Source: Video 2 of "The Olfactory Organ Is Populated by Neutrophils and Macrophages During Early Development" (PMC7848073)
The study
The authors look at neutrophils and macrophages in the developing zebrafish olfactory system. They add copper sulphate to the water, a treatment already known to damage olfactory sensory neurons, and film living, anaesthetised larvae.

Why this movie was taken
To follow macrophages before and during copper exposure. It is a single panel, a frontal view of the head of a 5-day-old larva. Red is mpeg1:mCherry, marking macrophages. Green is most likely OMP:YFP, marking ciliated olfactory sensory neurons: their cell bodies lie in the paired olfactory organs and their axons end in the olfactory bulbs. The video caption instead lists mpx:EGFP (neutrophils), but the matching figure legend and the green pattern fit OMP:YFP. Each frame is a maximum projection through 150 µm (3 µm sections) from a spinning-disc microscope, one every 2 min. The printed clock runs from 1 to 103 min. Copper sulphate (10 µM final) is added at 14 min and stays on. Scale bar 150 µm.

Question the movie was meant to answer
What, if anything, changes in the number, position, movement or shape of macrophages in and around the olfactory organs when copper is added?

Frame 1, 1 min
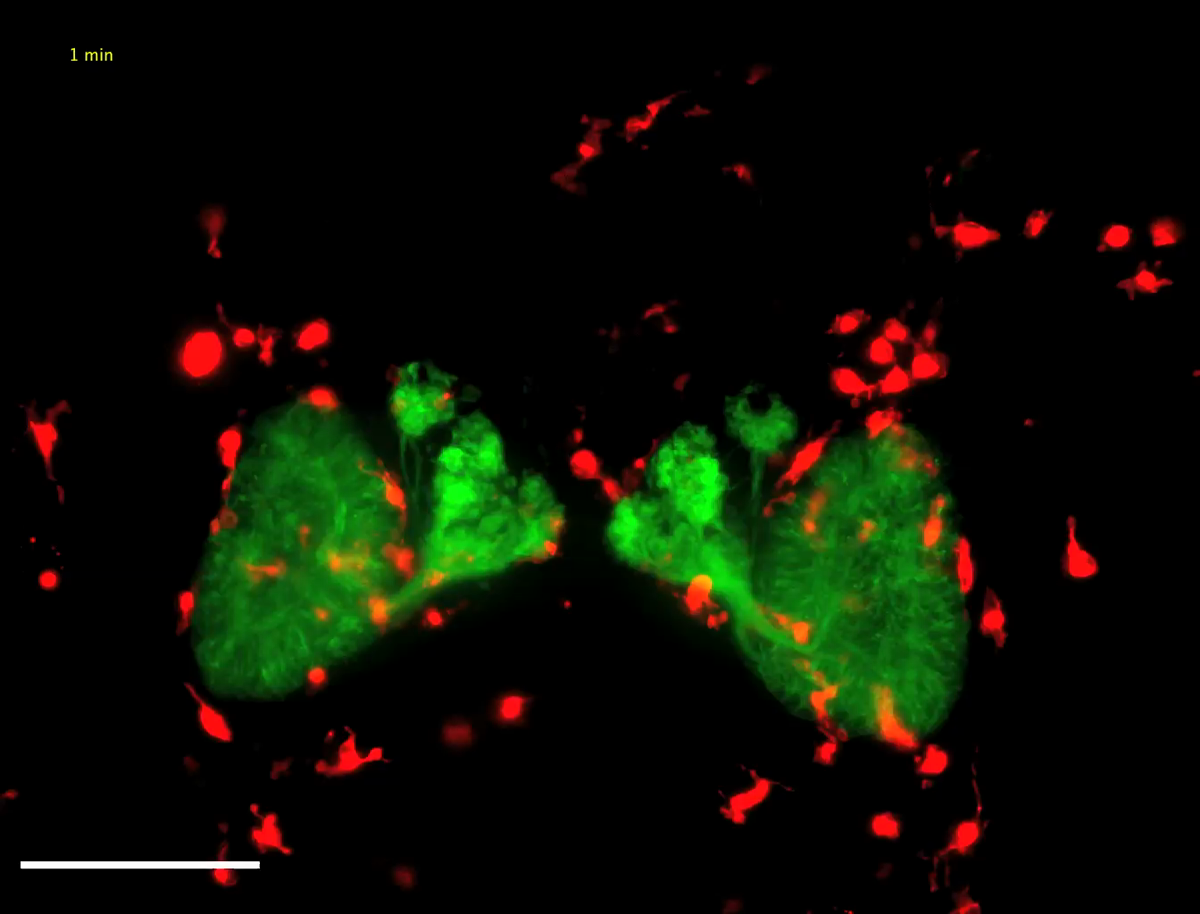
Each olfactory organ is a pit of sensory epithelium whose ciliated neurons sample the water and send axons straight into the brain. The OMP:YFP signal fits that anatomy and not neutrophils: fine, radially arranged cells fill the two lateral organs, and an axon bundle leaves each one medially to end in the bright, lobed glomeruli of the olfactory bulb, while thinner fascicles reach a separate rounded glomerulus. Because these neurons are exposed to the outside, they are vulnerable to dissolved copper, and debris or invading microbes would have to be handled by local phagocytes.

Before copper, mpeg1:mCherry macrophages already populate this territory. Some lie flattened or elongated along the organ margins, others sit along the olfactory nerve and near the bulbs, and several overlap the epithelium, though the projection cannot show whether they are within it or above or below it. Branched cells, probably surveying tissue, are scattered through the surrounding head, and compact, rounded ones cluster beside one organ's upper edge, so the two sides differ from the start.

The neurons look intact. The experiment asks whether copper injury makes macrophages enter, gather, move faster or change shape; a single frame cannot yet show their baseline motility.

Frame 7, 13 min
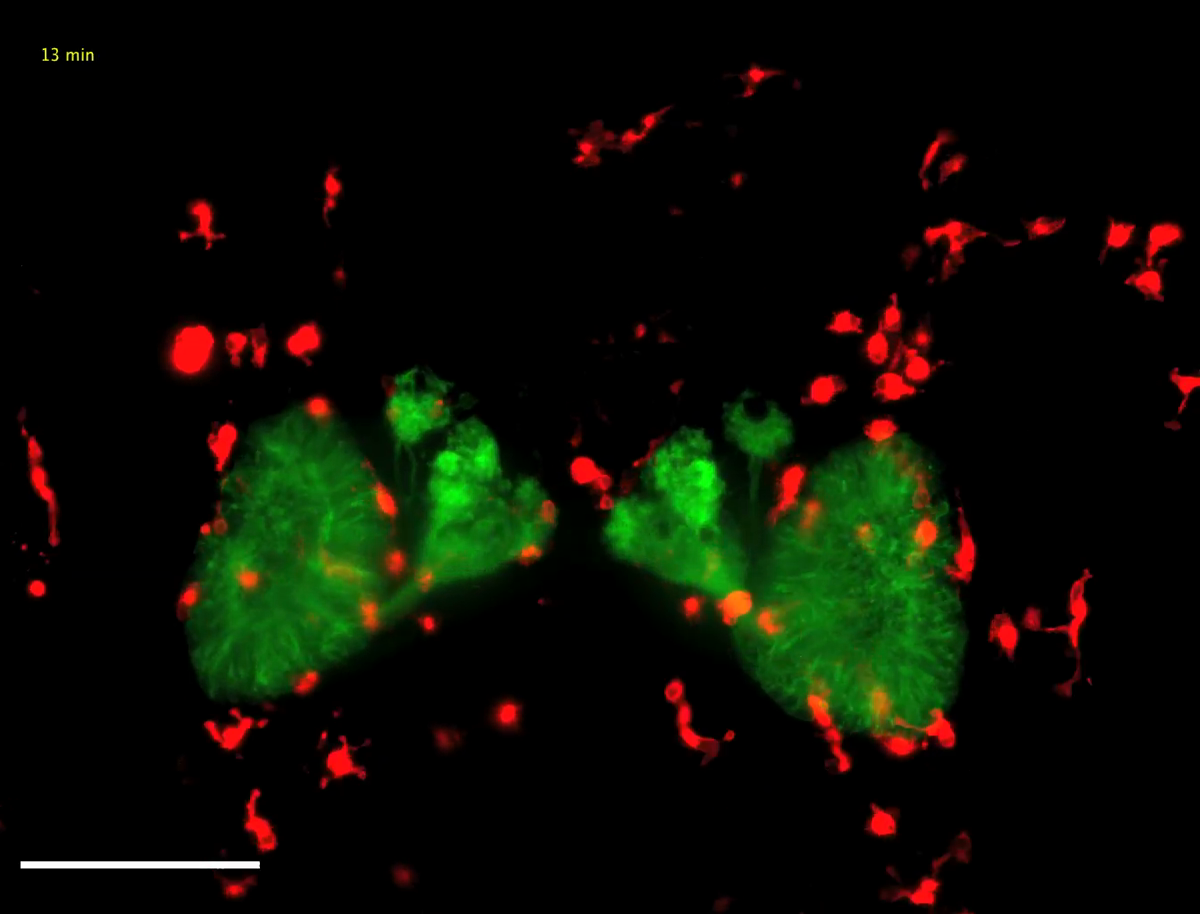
Before copper, the macrophages are already patrolling, but with no common direction. A branched cell below one organ sends out arms, draws itself into a long body and travels roughly 60 µm obliquely up toward the nerve and the midline in 12 min, about 5 µm/min. Beside the same organ, a teardrop-shaped cell stretches and branches while staying nearby, and another bends along the organ's lower edge. Along the nerve, macrophages elongate and then round up, and one appears to shift from the bulb side toward the organ. This is probably actin-driven probing and crawling, with the nerve and organ margin as possible tracks.

Other cells hold their posts: the rounded cluster near one organ's upper edge and many margin cells barely move. The macrophages therefore differ widely in motility, and neither organ shows clear net recruitment. OMP:YFP fades only about 3–6% in the epithelium but by about a quarter in the bright bulb terminals, without a change of form; since copper is not yet present, this is probably bleaching or a focus shift. Movement of one cell toward the nerve after copper will not be enough to show a response; a coordinated shift toward the organs would be more telling.

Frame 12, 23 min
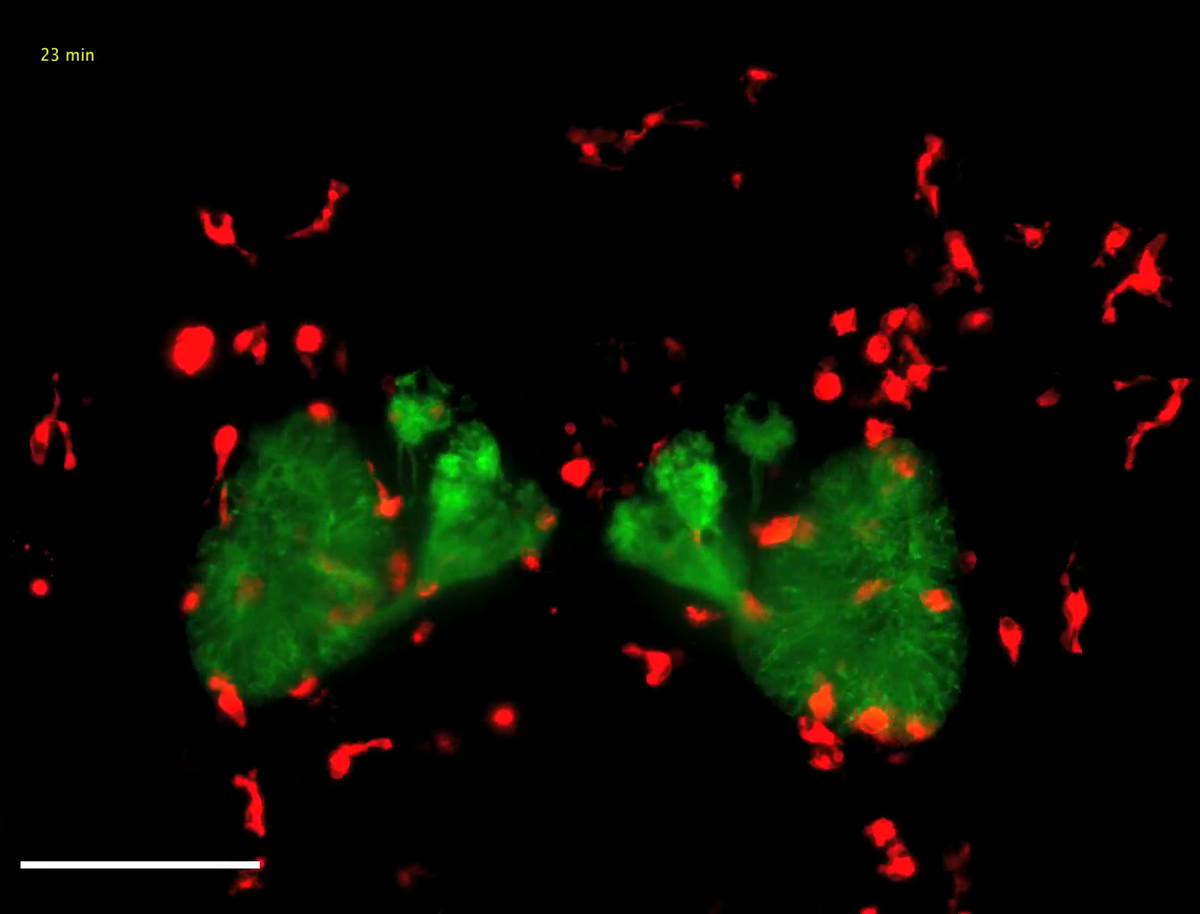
Within about nine minutes of copper addition, macrophages already next to the olfactory organs begin shifting onto them, most clearly on one side. There, a macrophage at the nerve–organ junction appears to stretch along the lower medial margin by 19 min and join cells at the lower pole by 21–23 min, faster than the earlier 5 µm/min crawler. A cell hugging the lateral edge becomes branched, then apparently moves over or into the epithelium, and one near the medial edge comes to overlap it. Several lower-pole cells round up. In the opposite organ, a macrophage from just below reaches the lower edge, about doubling macrophage coverage of that pole.

This probably reflects redeployment of neighbours by short-range damage signals such as ATP or hydrogen peroxide; a direct copper effect or continued patrolling remains possible. The timing has a parallel in the lateral line, where local macrophages enter within 10–20 min of neomycin (PMC7820375). The rounded cluster above stays put, and many distant cells only change shape, so there is no head-wide convergence.

The epithelial OMP:YFP has begun to fade, by about 10–12% since just before copper and at more than twice its earlier rate. Some axon terminals fade almost as much, so early neuronal injury cannot yet be told from bleaching or focus.

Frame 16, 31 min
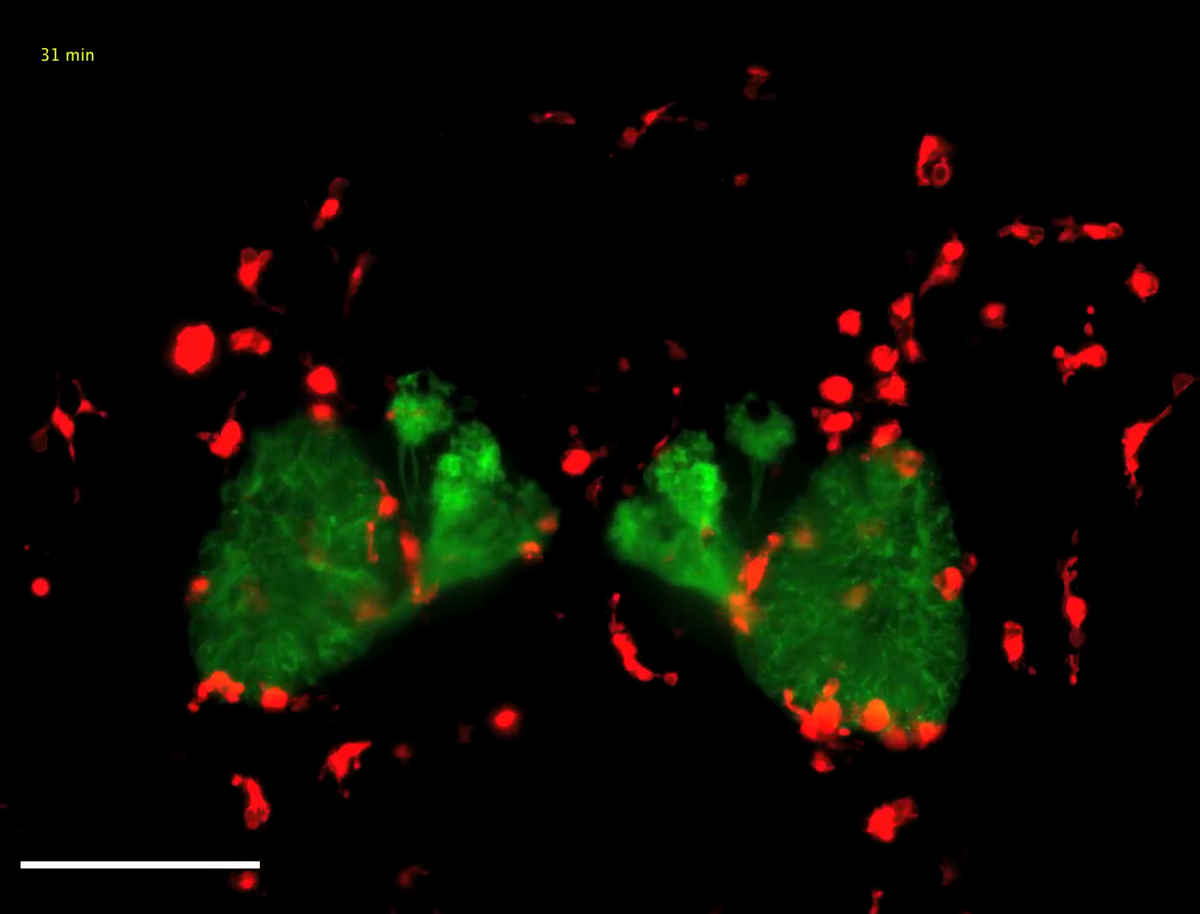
Seventeen minutes into copper, macrophages close to the organs are concentrating at two kinds of site on both sides: the lower poles and the point where the nerve leaves. In one organ, a macrophage on the upper medial edge stretches down to the nerve exit by 27 min, and a cell lying beneath the nerve appears to join it. At that organ's lower pole, cells from just below climb up and pack together; at the opposite pole, cells flatten along the edge, and coverage there is now more than twice the pre-copper level. Recruitment now also comes from above: one cell squeezes out of the rounded cluster toward the organ at roughly 9–10 µm/min, and a rounded cell above the other organ closes in at about half that speed. The cluster is therefore no longer entirely static.

A local damage signal fits this better than random patrol, since distant cells still change shape without converging. Macrophages mostly hold the margins, and the lateral cell described as entering the epithelium is back at its edge.

The neurons themselves are now changing. In both organs the epithelial OMP:YFP has lost a little over a fifth of its signal since copper was added and its fine radial pattern is breaking into coarse patches, while the axon terminals have lost at most about 16%. Bleaching alone does not explain that difference, so the exposed cell bodies are probably being injured.

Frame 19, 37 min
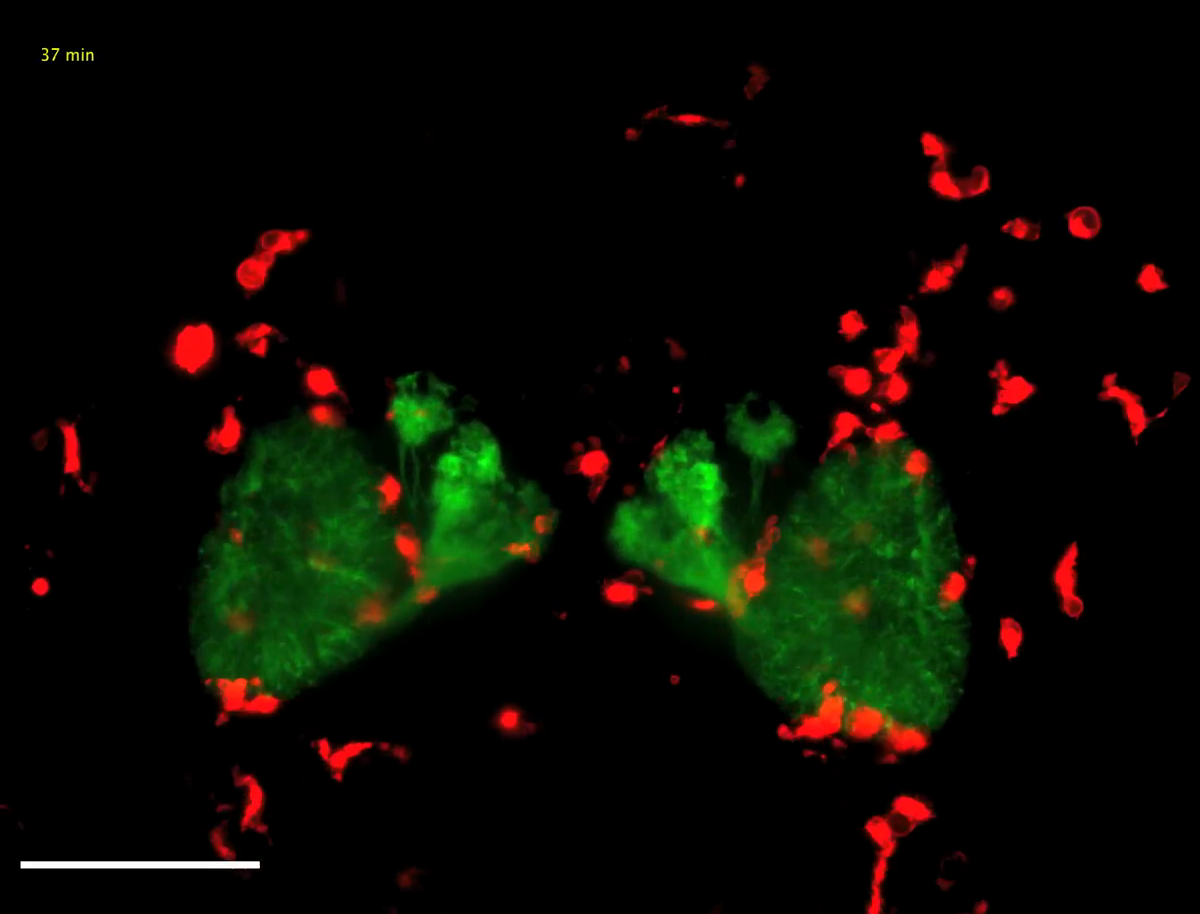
Twenty-three minutes into copper, macrophages still concentrate at the organ margins, and recruitment now appears to reach farther out. Lateral to one organ, a cell rounds its body, stretches, then contracts about 45 µm nearer, roughly 7 µm/min; the earlier statement that distant cells do not converge therefore no longer fully holds. Below that organ, another macrophage enters as a long process and reaches a pair still short of the pole. At its top, cells leaving the rounded cluster spread onto the epithelial edge, while lower-pole cells stay packed on both sides.

The nerve is not a one-way route. A midline macrophage shortens and climbs toward it, whereas a cell at the nerve exit slips medially toward the bulb; opposite, a stretched cell retracts and rounds up. Probably, attraction to damage is superimposed on continuing patrol.

The epithelial OMP:YFP keeps falling at about 1% per minute, to roughly 70% of its pre-copper level on both sides, while the bulb terminals hardly change over these minutes. Macrophages therefore gather while the exposed neurons lose signal, with the axon endings still in place.

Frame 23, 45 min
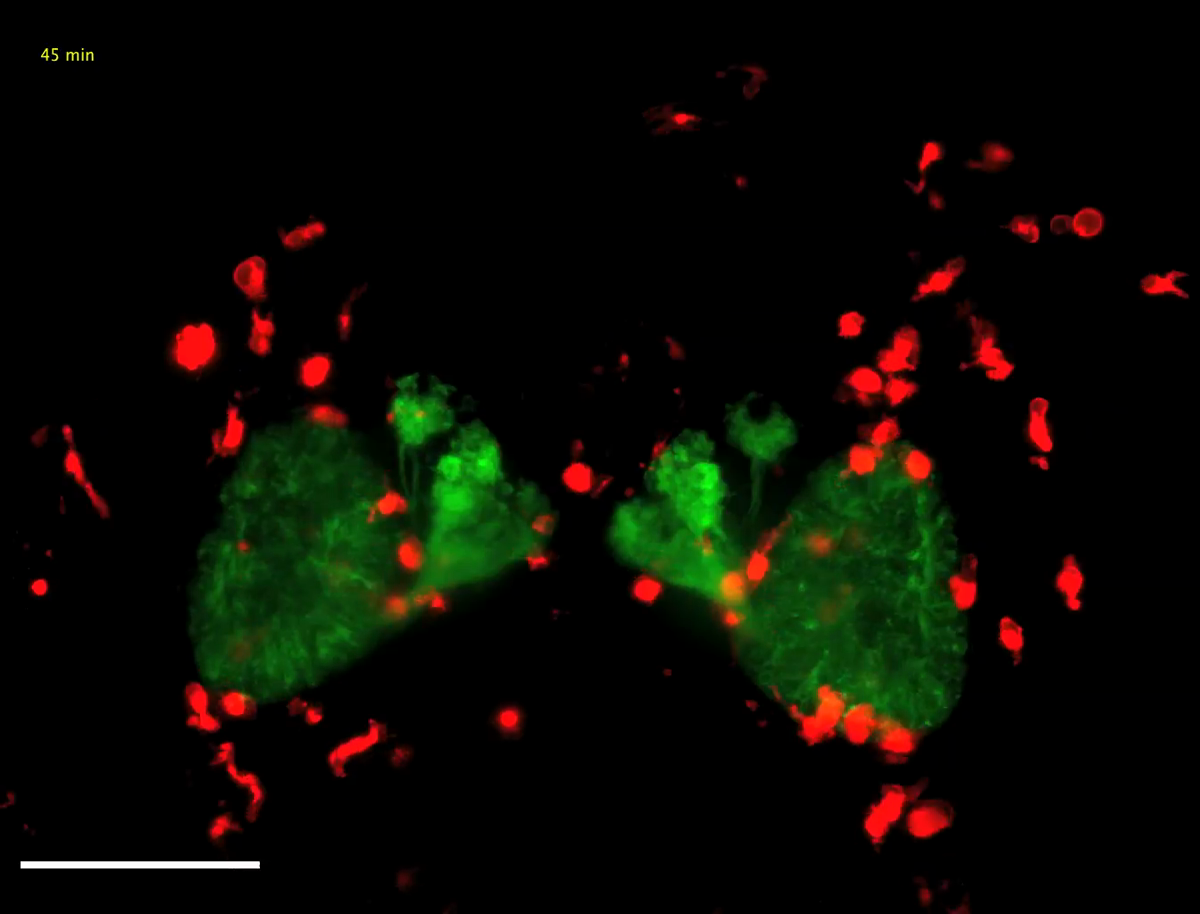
Thirty-one minutes into copper, macrophages are both still being drawn in and settling where they arrive. Lateral to one organ, a macrophage branches widely, pulls itself together and moves about 55 µm nearer, roughly 7 µm/min, like the earlier long-range recruit. At that organ's top, a cell with trailing arms slides onto the epithelial edge by 39 min, then rounds up and stays. A midline macrophage reaches toward the nerve and contracts closer to it, while cells at the nerve exit become more compact.

At the lower poles, margin cells also retract flat extensions and round up. They are swelling as well: macrophages at the organs are now typically about 12–13 µm thick, against about 10 µm before copper, while more distant cells are unchanged. This probably marks a switch from crawling to local arrest, perhaps with uptake of debris, but no engulfed neuronal material is visible and direct copper stress could also swell the cells.

Recruitment remains selective: the pair below one pole compacts without reaching it, and some outer cells only probe or drift away. The epithelial OMP:YFP is down to about two thirds of its pre-copper level, patchy rather than radial, while axon terminals persist, so rounding and swelling coincide with loss of signal from the neurons they touch.

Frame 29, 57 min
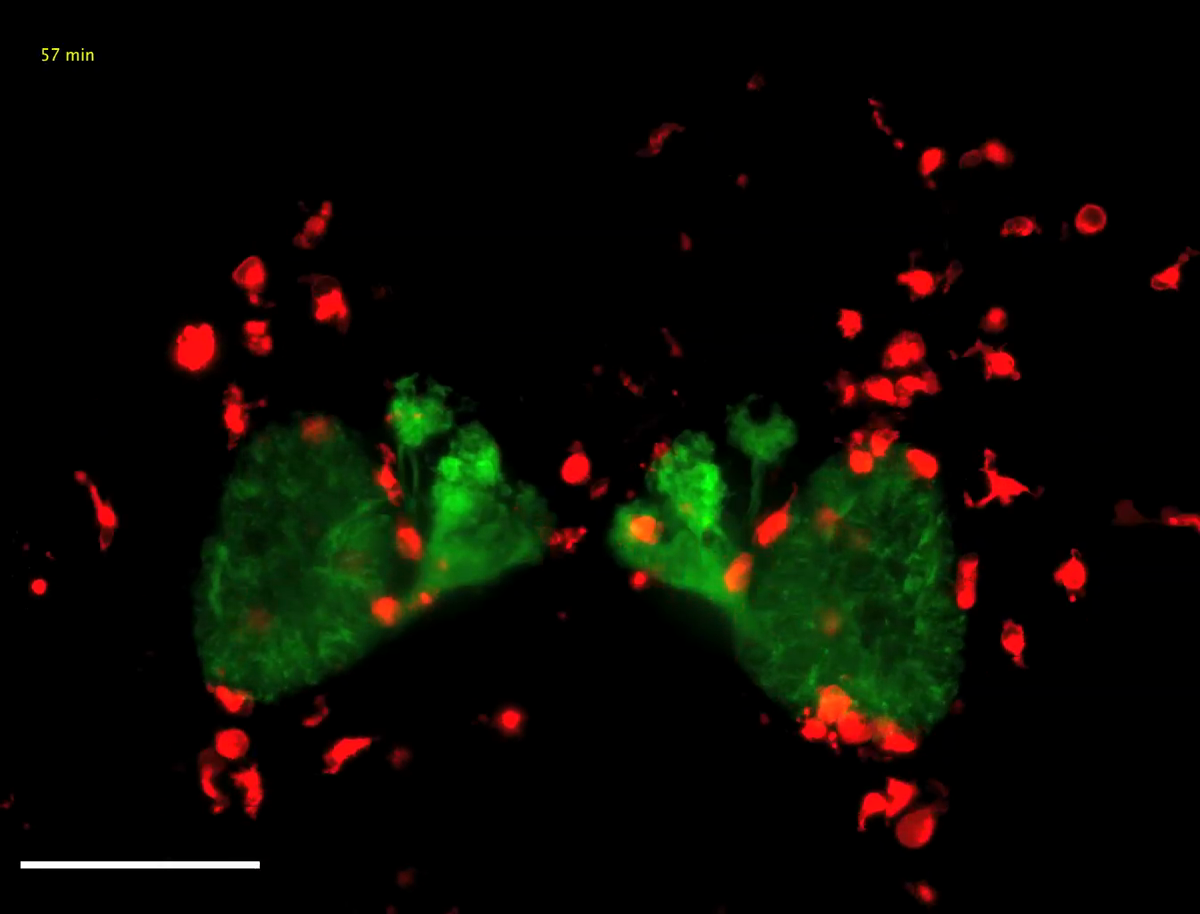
Forty-three minutes into copper, macrophages are exchanging places around the organs more than adding to their numbers, so the arrest I suggested earlier is not lasting for every cell. A lateral macrophage still comes in, about 40–45 µm closer to one organ by 51 min (roughly 7 µm/min), but then stays short of the margin and spreads branching arms. Above the other organ, a rounded cell that had been near the upper edge withdraws about 40 µm between 53 and 57 min. A lower-pole cell there drops off the margin and rounds up just below, and macrophage coverage of that pole returns to its pre-copper level.

The nerve carries traffic both ways: one macrophage leaves its underside and moves over the olfactory bulb, at least in projection, while two at the nerve exit press together and then part, one climbing the organ's medial edge. The opposite lower pole stays packed with swollen cells, and below it one macrophage balloons to over 20 µm with a dim interior.

Probably the damage cue is now weaker or more even, leaving local search to dominate; copper effects on motility are also possible. The loss of epithelial OMP:YFP has slowed too, to about 60% of the pre-copper level, with patchy, streaky remnants; axon terminals persist.

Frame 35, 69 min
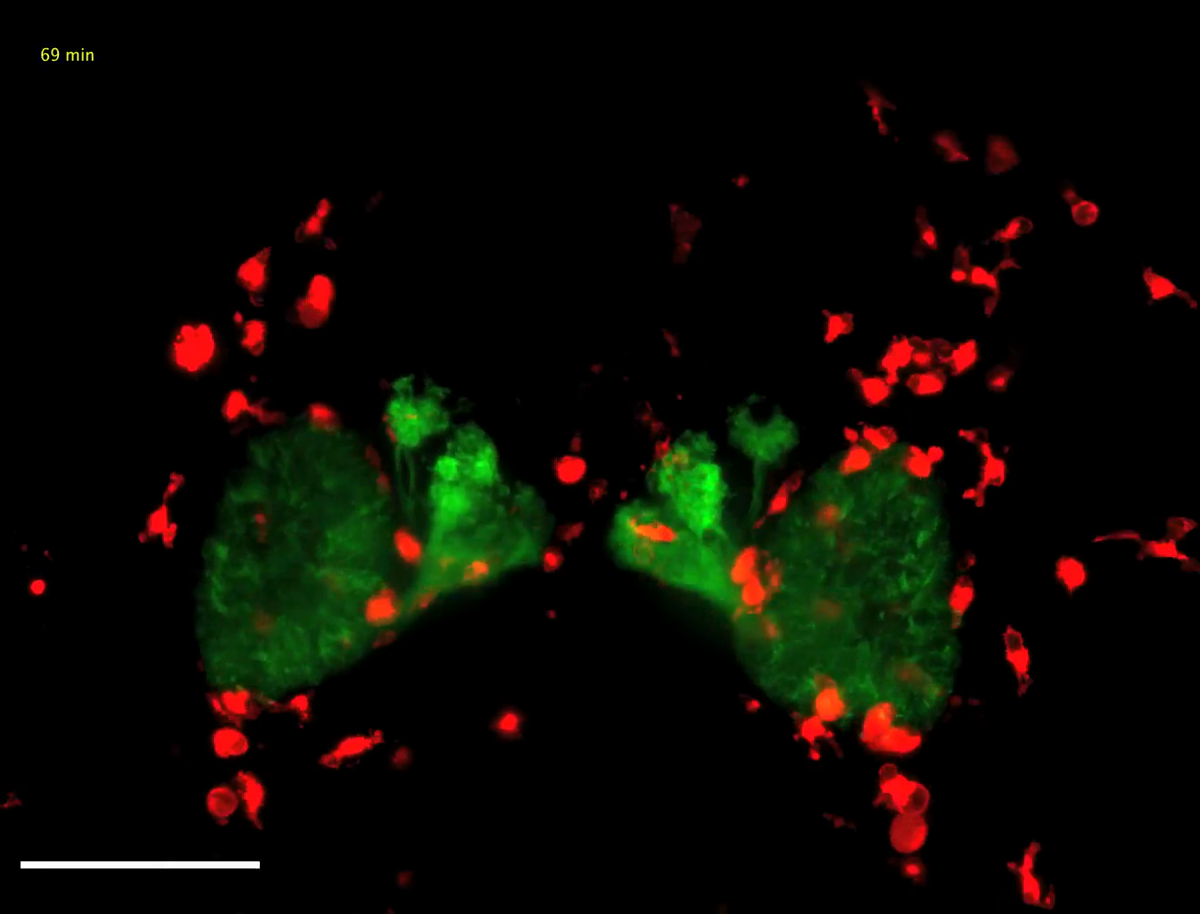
Fifty-five minutes into copper, macrophages are again gathering where the nerve leaves one organ, which weakens my suggestion that the damage cue was fading. A cell on that organ's upper medial edge slides down to the nerve exit by 61 min, and another beneath the bulb appears to travel back along the nerve to join it, leaving about three cells pressed together.

The rounded cluster above acts as a way station: one cell stretches from it onto the organ and down the vacated medial edge, roughly 75 µm, while a branched neighbour contracts into the cluster. The organ margin therefore probably serves as a crawling track.

Movement remains mixed. The same organ's packed lower pole loosens into two groups, and across the midline a nerve macrophage moves toward the bulb while a lateral cell creeps closer to the organ. The epithelial OMP:YFP is now 54–59% of its pre-copper level and falling only slowly, whereas the axon terminals keep most of theirs. Most of the neuronal signal loss has thus already happened, and macrophages are still redistributing around what remains.

